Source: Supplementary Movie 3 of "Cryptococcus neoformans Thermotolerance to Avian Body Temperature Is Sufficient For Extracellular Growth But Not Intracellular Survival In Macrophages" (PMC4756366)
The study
The authors grow primary monocyte-derived macrophages from chicken blood, let them take up the yeast Cryptococcus neoformans (strain H99GFP) for 2 hours at 42 °C, wash off free yeast, and follow host and fungal cells by time-lapse microscopy at bird body temperature (42 °C) or at 37 °C.

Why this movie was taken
It belongs to the part of the study on how yeast and host macrophage interact over time, and whether temperature changes this. It follows a single avian macrophage at 37 °C. Phase contrast only, one panel, 20× objective; no fluorescence is shown, so the yeast's GFP cannot be used to tell yeast from other round bodies or live from dead. Frames are 2 min apart, 461 frames, so about 15 h if none were dropped. Arrows added by the authors mark places to watch. No scale bar is stated; yeast are normally 3–5 µm across.

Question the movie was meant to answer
What happens to the yeast and to the macrophage holding them over many hours at 37 °C?

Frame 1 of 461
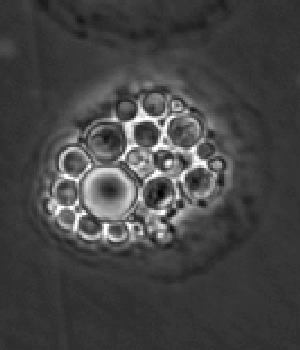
The system is a chicken macrophage that has taken up *Cryptococcus neoformans*, a yeast protected by a tough wall and a polysaccharide capsule. Macrophages normally enclose such prey in phagosomes, then acidify them and deliver lysosomal enzymes. In other macrophages, this yeast can tolerate that treatment, bud inside the phagosome, and leave either by lysing the host or by vomocytosis, a non-lytic expulsion that the host survives. The movie tests which of these outcomes occurs over hours at 37 °C, several degrees below bird body temperature, where avian defences may work differently and the fungus grows more comfortably.

At the start the macrophage is heavily loaded but structurally intact. Its thin, spread margin still surrounds a crowded cluster of round bodies, and the surrounding cytoplasm is not visibly collapsed. Many bodies fit yeast in phagosomes, and the double outline around one next to the largest body may be a yeast wall inside a host membrane. The largest, evenly graded body could be an enlarged yeast or a swollen vacuole. Some smaller ones are probably host vacuoles or lipid droplets. Phase contrast alone cannot settle these identities or fungal viability; budding or expulsion would be more informative. Another cell lies nearby.

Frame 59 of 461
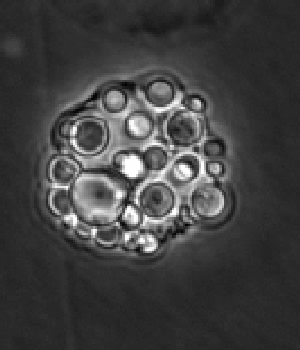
Over almost two hours the macrophage holds its cargo but does not hold its shape. It draws in its thin, spread margin at about one hour, spreads again, and by now has drawn in once more; the withdrawn margin seems to feed the cell body, which widens by about a fifth while pale cytoplasm opens between its contents. Because the first retraction reversed, this is probably actin-driven remodelling with changing adhesion rather than death; the surface still looks continuous. Retraction probably thickens the cell, which may explain the brighter bodies, so that brightness is not evidence of killing.

Most large bodies can be followed throughout, with no clear budding or expulsion. Free round bodies, probably yeast, came close and drifted off without visible uptake, and no matching loss from this cell marks it as their source.

The largest body flattens and dents against its neighbours, which now favours a soft, fluid-filled vacuole over an enlarged yeast. Granular texture shifts inside several other bodies. Some of the larger free yeasts are grainy too, so these may be yeasts with moving internal granules as well as vacuoles with moving contents.

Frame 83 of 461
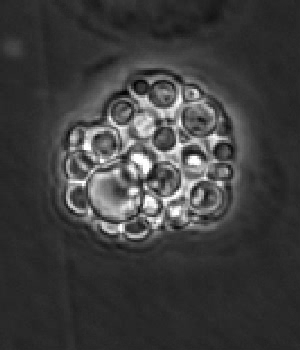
The macrophage is still actively remodelling its edge while a yeast it carries appears to be budding. It held its wide, rounded shape for about half an hour, then within about eight minutes spread a broad, thin veil from one flank, probably an actin-driven lamella, whose dark edge then shifts around the margin. Meanwhile the cell body contracted and its surface sank between the outer bodies. A cell that can still extend membrane is probably alive; part of the veil could belong to the neighbour.

A small dark body grows from the side of a grey, round body near the margin facing the neighbour. It is absent at the start of the interval, a nub within a few minutes, and by now about half as wide as its partner, whose own size does not change. Steady growth at a fixed point of contact is what a bud on a mother yeast does, so this is the first good evidence that the fungus is alive and multiplying inside the host.

Contraction presses the cargo together. Bodies overlap the edge of the large vacuole, consistent with stacking in a thicker cell; fusion is not evident. A refractile body shifts inside a roomier compartment, as yeast or debris could in a spacious phagosome. No expulsion or lysis is visible.

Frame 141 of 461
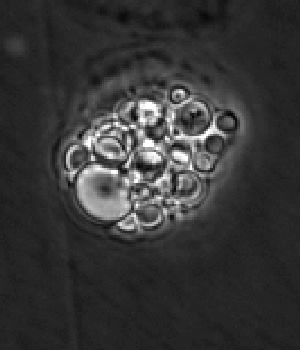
The macrophage expels two yeasts and stays whole: this is vomocytosis, seen directly. First the yeast finishes dividing inside it. The dark bud keeps growing and separates from its grey mother after about half an hour; by the time they leave it is about 70% of the mother's width. Midway the cell body widens abruptly, by about 16% in two minutes, then draws in again, leaving mother and daughter in a lobe toward the neighbouring cell, where the authors place an arrow.

At about 4 h 22 min the mother brightens at the edge of the lobe, and two minutes later it lies outside as a sharply ringed, refractile cell. The daughter's place empties in the same two minutes; a body of its size appears against the margin and is free by 4 h 28 min. The two drift off together and have left the field by about 4 h 36 min. The lobe subsides into thin cytoplasm, so nothing has burst. In a mouse macrophage line, expulsion was similarly quick and occurred by fusion of the phagosome with the plasma membrane (PMC2920849); the paired exit suggests that mother and daughter shared a compartment.

The free bodies on the opposite side, including a budding pair, arrive while the lobe is still full, so they are passers-by. The large vacuole persists, and a veil re-forms around the emptied lobe.

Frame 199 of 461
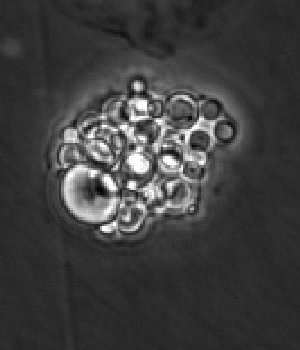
The macrophage recovers from its first expulsion and keeps exploring its surroundings, then draws in its veils with the rest of its cargo aboard. The thin veil facing its neighbour withdraws over roughly the first half hour while another spreads on the opposite flank; this too is gone by the end. That shifting protrusion suggests polarised actin assembly in a living cell, so expulsion has not disabled it. The later rounding probably thickens it, which could sharpen the vacuole's contrast without real change in its contents, since its diameter barely changes.

At least three free yeasts, one with an apparent bud, appear near the midpoint and are gone within about a quarter of an hour. No matching cargo is lost, so they most likely drifted past.

From about 70 minutes into the interval a small round body appears at the margin, capping a bright body. It starts as a barely visible nub and enlarges steadily as it stands out from the cell. A bud growing from a yeast would do this, as the earlier bud did; a yeast slowly emerging through the cell's surface would look much the same, and a host bleb is not excluded. A dark body emerges among the outer compartments, perhaps only moving into view. Neither lysis nor a completed expulsion is visible.

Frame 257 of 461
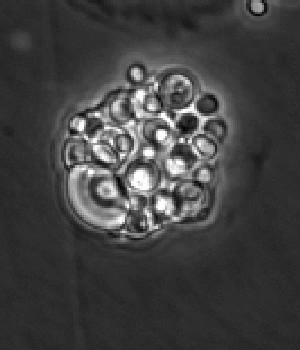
The macrophage reorganises its interior while a second yeast-like body prepares to leave its edge. The small marginal body keeps enlarging for about the first quarter hour, then holds its size. It loses its close contact with its bright partner and becomes a compact sphere standing on the margin. The authors' arrow points to it about a quarter of an hour before the end. It still touches the cell, so release is not complete.

A rounded body at the edge of the large vacuole pushes progressively across it over about an hour and a half. The last step is abrupt: in the final two minutes the cell body widens by about 12%, compartments brighten together, the rounded body looks ringed inside the vacuole's outline, and the vacuole becomes broader and flatter-sided. This could be a compartment pressing into the soft vacuole or lying over it, a fused phagosome, or a yeast inside it; because thickness and focus change at the same moment, overlap is the simplest reading. Brief, thin veils early on suggest the cell is still alive.

Free bodies of mixed sizes repeatedly sweep past and vanish without matching cargo loss. Some are nearly as big as the grey marginal compartment, so size alone cannot mark that as a host vacuole. No lysis is visible.

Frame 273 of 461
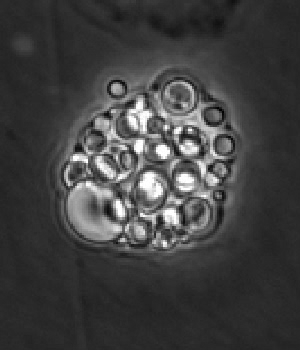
The macrophage releases a second yeast-like body as it widens. Over the first six minutes its area grows by about another tenth, and by about eight minutes the small marginal body stands clear of the edge as a sharply ringed sphere, with a gap between it and the cell. The host's edge closes smoothly beneath it, with no lysis, so this again fits non-lytic expulsion. It is less direct than the first, because the body had long bulged from the margin and may already have been partly or wholly outside. It then moves slowly along the edge without growing. Unlike passing yeasts, which cross quickly, it lingers, perhaps held by capsule or thin membrane.

The widening also loosens the packed cargo. The ringed body leaves the face of the large vacuole, which becomes smooth and evenly graded again with only a bright sliver at its inner edge. Such quick reversal fits a neighbouring compartment that had overlapped or pressed into a soft vacuole, and weakens the suggestions of fusion or an enclosed yeast. Elsewhere cytoplasm opens between compartments, which look rounder. Refractile contents keep shifting inside several, including the large central one, as expected of yeast or debris in spacious phagosomes, though focus contributes.

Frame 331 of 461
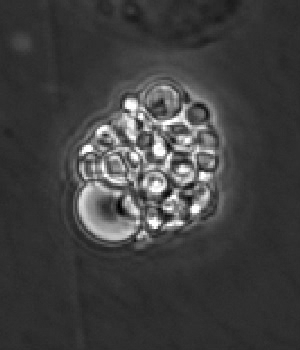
The macrophage loses its lingering yeast and contracts again, mostly during the first hour, then stays compact. The yeast holds its place beside the margin for almost half an hour, then within two minutes jumps away and drifts off. So sudden a departure after about 50 minutes of staying close suggests that a flexible attachment gave way, or that a current caught it; a passing group of yeasts crosses at the same moment. Actomyosin tension with weakening adhesion would explain the contraction. Cytoplasmic gaps close, a grey compartment at the edge is squeezed into an elongated shape, and the outline sinks between the outer bodies. A faint veil spreads from one side at about 75 minutes and withdraws, suggesting a living cell, although weakening is possible.

A second small bright body rises from the bright cluster at the same part of the margin, starting before the free one leaves, and enlarges over the next hour or more. It may be another bud or another yeast working outward; a host vacuole is possible.

The large central compartment shrinks gradually around its refractile contents. A spacious phagosome losing fluid would do this, but compression or a focus change could also contribute. The large vacuole keeps its size, so the compartments do not all shrink together. Other free yeasts pass quickly, with no matching cargo loss. No new expulsion or lysis is clear.

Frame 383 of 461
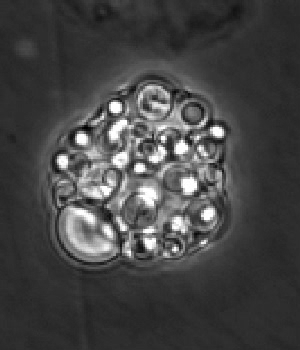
The macrophage stays tightly contracted for a little over an hour and a half, then widens abruptly and pushes a bright body out at its edge. In eight minutes its area grows by about a third, with the first large step in only two; the outline smooths and pale cytoplasm opens between compartments that had been pressed together. Freed from crowding, many compartments look rounder, and the central one, which had been shrinking, now appears broader. That favours compression or focus over steady fluid loss as the earlier explanation.

Two causes are plausible. Released actomyosin tension would repeat the smaller relaxations seen before. Alternatively, a failing membrane could let in water, the swelling that precedes lytic death. The speed and breadth make swelling a real concern, but the edge is continuous and the cargo remains inside.

In the first two minutes of widening, a compact, refractile body protrudes where a bright patch had lain between two outer compartments, the place the authors' arrow marks shortly before. No free yeast had come near in the preceding half hour, so it most likely came from within the cell. Several other bright, compact bodies now stand out, and could be yeasts or lipid droplets. A brief veil nearby midway could be the neighbour's. The large vacuole persists with altered internal contrast, probably partly from changed thickness or focus.

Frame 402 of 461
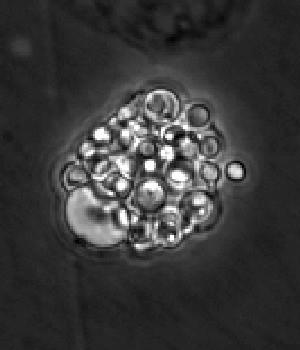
The macrophage releases the marginal body and stays whole, a third non-lytic release. The bright body that protruded from its flank lies just outside within about four minutes, its former place empty and the edge closed beneath it. The gap then widens slightly and the body lingers there for half an hour, its size unchanged, so a thin membrane tether or contact may hold it. Its compact, sharply bounded form fits a yeast. It first appeared between outer compartments when the cell widened, with no free yeast nearby to supply it, so it was probably inside before. The opening of its phagosome is not seen.

The cell also contracts again, fairly steadily, giving back most of the last widening. Cytoplasmic gaps close, the outline sinks between outer compartments, and neighbours dent the large vacuole deeply, again showing that it is soft. This reversal favours relaxed actomyosin tension over the pre-lytic swelling I raised. The central compartment becomes smaller and more evenly bright, through compression, fluid loss or focus. No lysis or clear budding is visible.

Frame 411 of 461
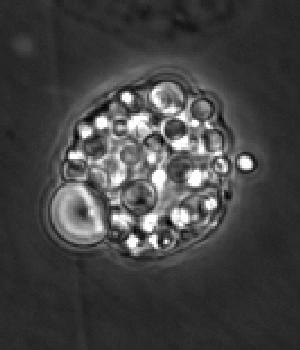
The macrophage spreads abruptly after holding its compact shape for about 12 minutes. Thin veils reach out first from one flank, then from the opposite one past the lingering free body. Within the next two to six minutes the cell body widens, its outline smooths and cytoplasm opens between compartments. Veils just before the expansion suggest actin-driven protrusion and released cortical tension in a living cell, rather than passive swelling alone. However, they have disappeared by the end, so water entry through a stressed membrane is not excluded. The edge remains continuous, with no visible lysis. This time the widening releases nothing, so such a change of shape is not enough for expulsion.

As crowding eases, the large vacuole first flattens, then loses its dents and bulges from the flank, while bodies that overlapped it separate. This again favours compression over fusion. The central compartment broadens but loses its bright contents, probably through refocusing or movement.

The free body, probably a yeast, shifts outward with the margin. This strengthens the idea of membrane contact or a tether.

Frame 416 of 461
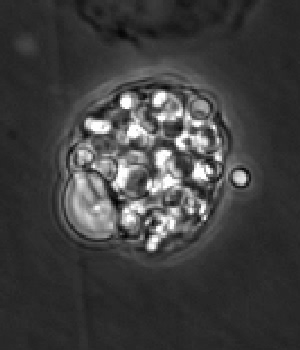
The macrophage contracts again, undoing about half of its last expansion within ten minutes. The change is gradual at first and sharpest in the final four minutes, when the cytoplasm between compartments closes and the central compartment is squeezed among its neighbours. A cell that repeatedly expands and recoils is probably still regulating actomyosin tension. This weakens water entry as the cause of the last widening, since lytic swelling should not reverse so readily.

The large vacuole stops bulging from the flank and is drawn inward, becoming longer and flatter against the cargo. Streaks appear across it by about four minutes, probably folds in its membrane or compartments pressing over it; it is reshaped rather than emptied. Other compartments change contrast as they overlap, so fusion cannot be inferred.

The free body slides along the flank early, then stays close as the margin draws in. That fits a flexible attachment, although drift is possible. It is now sharply ringed but not larger. There is no further release, clear budding or lysis.

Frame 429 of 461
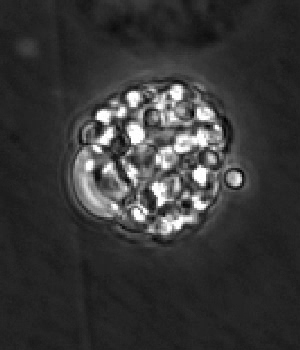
The macrophage first lets its large vacuole bulge out, then rounds up and pulls it back in, so its cortex is probably still changing tension. Within about four minutes the vacuole loses its streaks and becomes a smooth sphere on the flank, while the outline sinks beside it. Local squeezing of a soft, fluid-filled compartment through a slacker patch of cortex would explain this. The quick clearing also argues against lasting folds or fusion as the source of the streaks.

The vacuole stays out until about 18 minutes. Over the last eight, the cell becomes smaller and rounder, and neighbouring compartments cover the vacuole's inner side, leaving a pale crescent. Much of the cargo shifts together, so the granular compartment that had stood out at the margin facing the neighbour is probably displaced or out of focus rather than emptied.

The free body, probably a yeast, slides along the flank, moves away, then returns close to the margin without growing, again suggesting a flexible attachment. No new release, clear budding or lysis is visible.

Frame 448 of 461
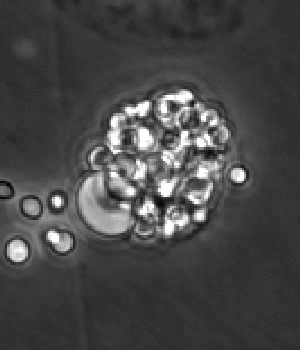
The macrophage keeps its cargo tightly contracted yet still sends membrane out, so it is very probably alive. A thin veil appears on one flank by about 12 minutes, then at successive positions around the margin, reaching the opposite side as a broad arc before vanishing by 38 minutes. That sequence suggests lamellar protrusion travelling around the cortex, probably by local actin assembly. The veil extends past the lingering free body without visible uptake.

That body, probably a yeast, stays close to the flank without growing. At least five other free bodies, including an apparent budding pair, enter from outside and sweep past together over about the last ten minutes. They show no matching loss of cargo, so expulsion is unlikely. They may share a current or be loosely linked by capsule. Their speed makes attachment of the lingering body more likely.

The large vacuole bulges farther while a smoothly outlined compartment dents its inner side. Their boundary stays sharp, favouring pressing or overlap over fusion. There is no visible lysis.

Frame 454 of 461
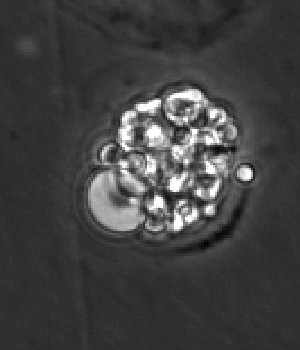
The macrophage sends another lamella around its flank, the most complete wave yet. Within about two minutes a thin veil rises beside the lingering free body. It broadens toward the neighbour, wraps much of that side by eight minutes, then withdraws there while its dark, probably ruffled edge persists farther round, drawn closer to the cell. Such a travelling front fits locally renewed actin assembly and supports a living host. The cell body also shifts slightly toward the veil, perhaps pulled by brief adhesions.

The veil passes beyond the free body, probably a yeast, yet withdraws without taking it in. The body moves with the macrophage, again suggesting attachment. The passing group leaves in a similar arrangement, with its budding pair still together, consistent with a shared current or linkage.

Two overlapping compartments facing the neighbour come to share one rounded outline. Fusion is possible, but stacking or rotation could look the same. The large vacuole stays dented, with no lysis or clear new expulsion.

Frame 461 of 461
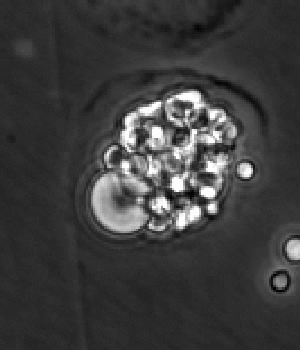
The macrophage ends the movie alive and still sending membrane outward. Within about four minutes the dark edge on the flank away from its neighbour fades, and a new veil rises on the side facing the neighbour. The front then moves around that side, ending as a broad arc, as renewed actin assembly would produce. The free body, probably a yeast, stays beside the flank without visible uptake or growth. Two more free bodies appear only at the end, with no matching cargo loss, so they probably drifted in.

Inside, a compact bright body becomes distinct at the edge of one compartment in the last four minutes, through movement or focus rather than proven budding. The boundary between the large vacuole and the compartment denting it softens; fusion is possible, but earlier overlaps reversed.

After roughly 15 hours, this host has let yeast-like bodies go on three occasions and survives with most of its cargo, which is what distinguishes vomocytosis from lytic escape. At least one yeast divided inside it before leaving. Whether the macrophage killed any of the yeast that remain is unresolved.

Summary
A macrophage normally confines yeast in phagosomes and tries to kill them there, while *Cryptococcus* can resist, multiply or be expelled. This macrophage stays whole for about 15 h 20 min and lets yeast-like bodies go three times. Near 2 h a dark bud starts to grow on a grey body inside it and separates by about 3 h 15 min. Between 4 h 22 min and 4 h 24 min the mother passes from the host's lobe to the outside; the daughter is free by 4 h 28 min, and both drift away. A second body, which had enlarged at the margin since about 5 h 50 min, stands clear by 8 h 40 min and drifts off near 9 h 34 min. A third protrudes at 12 h 36 min, lies outside at 12 h 48 min, and lingers to the end.

Throughout, the host repeatedly draws in and re-extends its margin, and its body widens abruptly and recoils, probably by changing actomyosin tension and adhesion. The largest compartment is soft and repeatedly dented, so it is probably a host vacuole. In the last hour the cell sends lamellae around its margin, one still extended at the end. Many free yeasts drift past with no matching loss from the host.

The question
The movie answers it well for escape. At 37 °C yeasts can leave this macrophage by vomocytosis, and the host survives each time. The first release is direct: both bodies are inside in frame 132, the mother is outside in frame 133, and the lobe is empty. The second (frames 257 to 261) and third (frames 384 to 386) are less direct, because each body bulged from the margin beforehand and no phagosome opening is seen. The authors count three vomocytic events, and their arrows in frames 128, 250 and 373 point to these places.

It answers partly for growth: one bud is followed from its appearance to separation. The fate of the remaining bodies is unresolved. More compact ones are visible late, but cell thickness or focus could explain that, and killing cannot be judged without the GFP signal. One cell at 37 °C cannot show a temperature effect.

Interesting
First, a yeast divides inside the host and mother and daughter leave almost together. A shared phagosome fusing with the plasma membrane would explain this; fusion of that kind was shown in a mouse macrophage line (PMC2920849). I am confident of the paired exit, moderately so of the shared compartment. Fluorescent dextran in the phagosome, lost at expulsion, would test it.

Second, the second and third releases accompany abrupt widening of the host, by about 22% and 34% in area over eight minutes. Similar widenings near 3 h 36 min and 13 h 36 min release nothing, and the first release has none, so widening may help but is neither enough nor required. Three cases could be coincidence. Actin and myosin reporters, and myosin inhibition, scored over many cells would tell.

Third, the released bodies behave differently. The first pair is gone in about ten minutes, the second stays close for about 50 minutes and then leaves suddenly, and the third stays for about 2.5 h while veils pass it without taking it in. A tether or adhesion is moderately likely; capsule blocking re-uptake, or a non-viable yeast, is speculative. Membrane and capsule labelling, acapsular yeast and a viability dye would distinguish these.

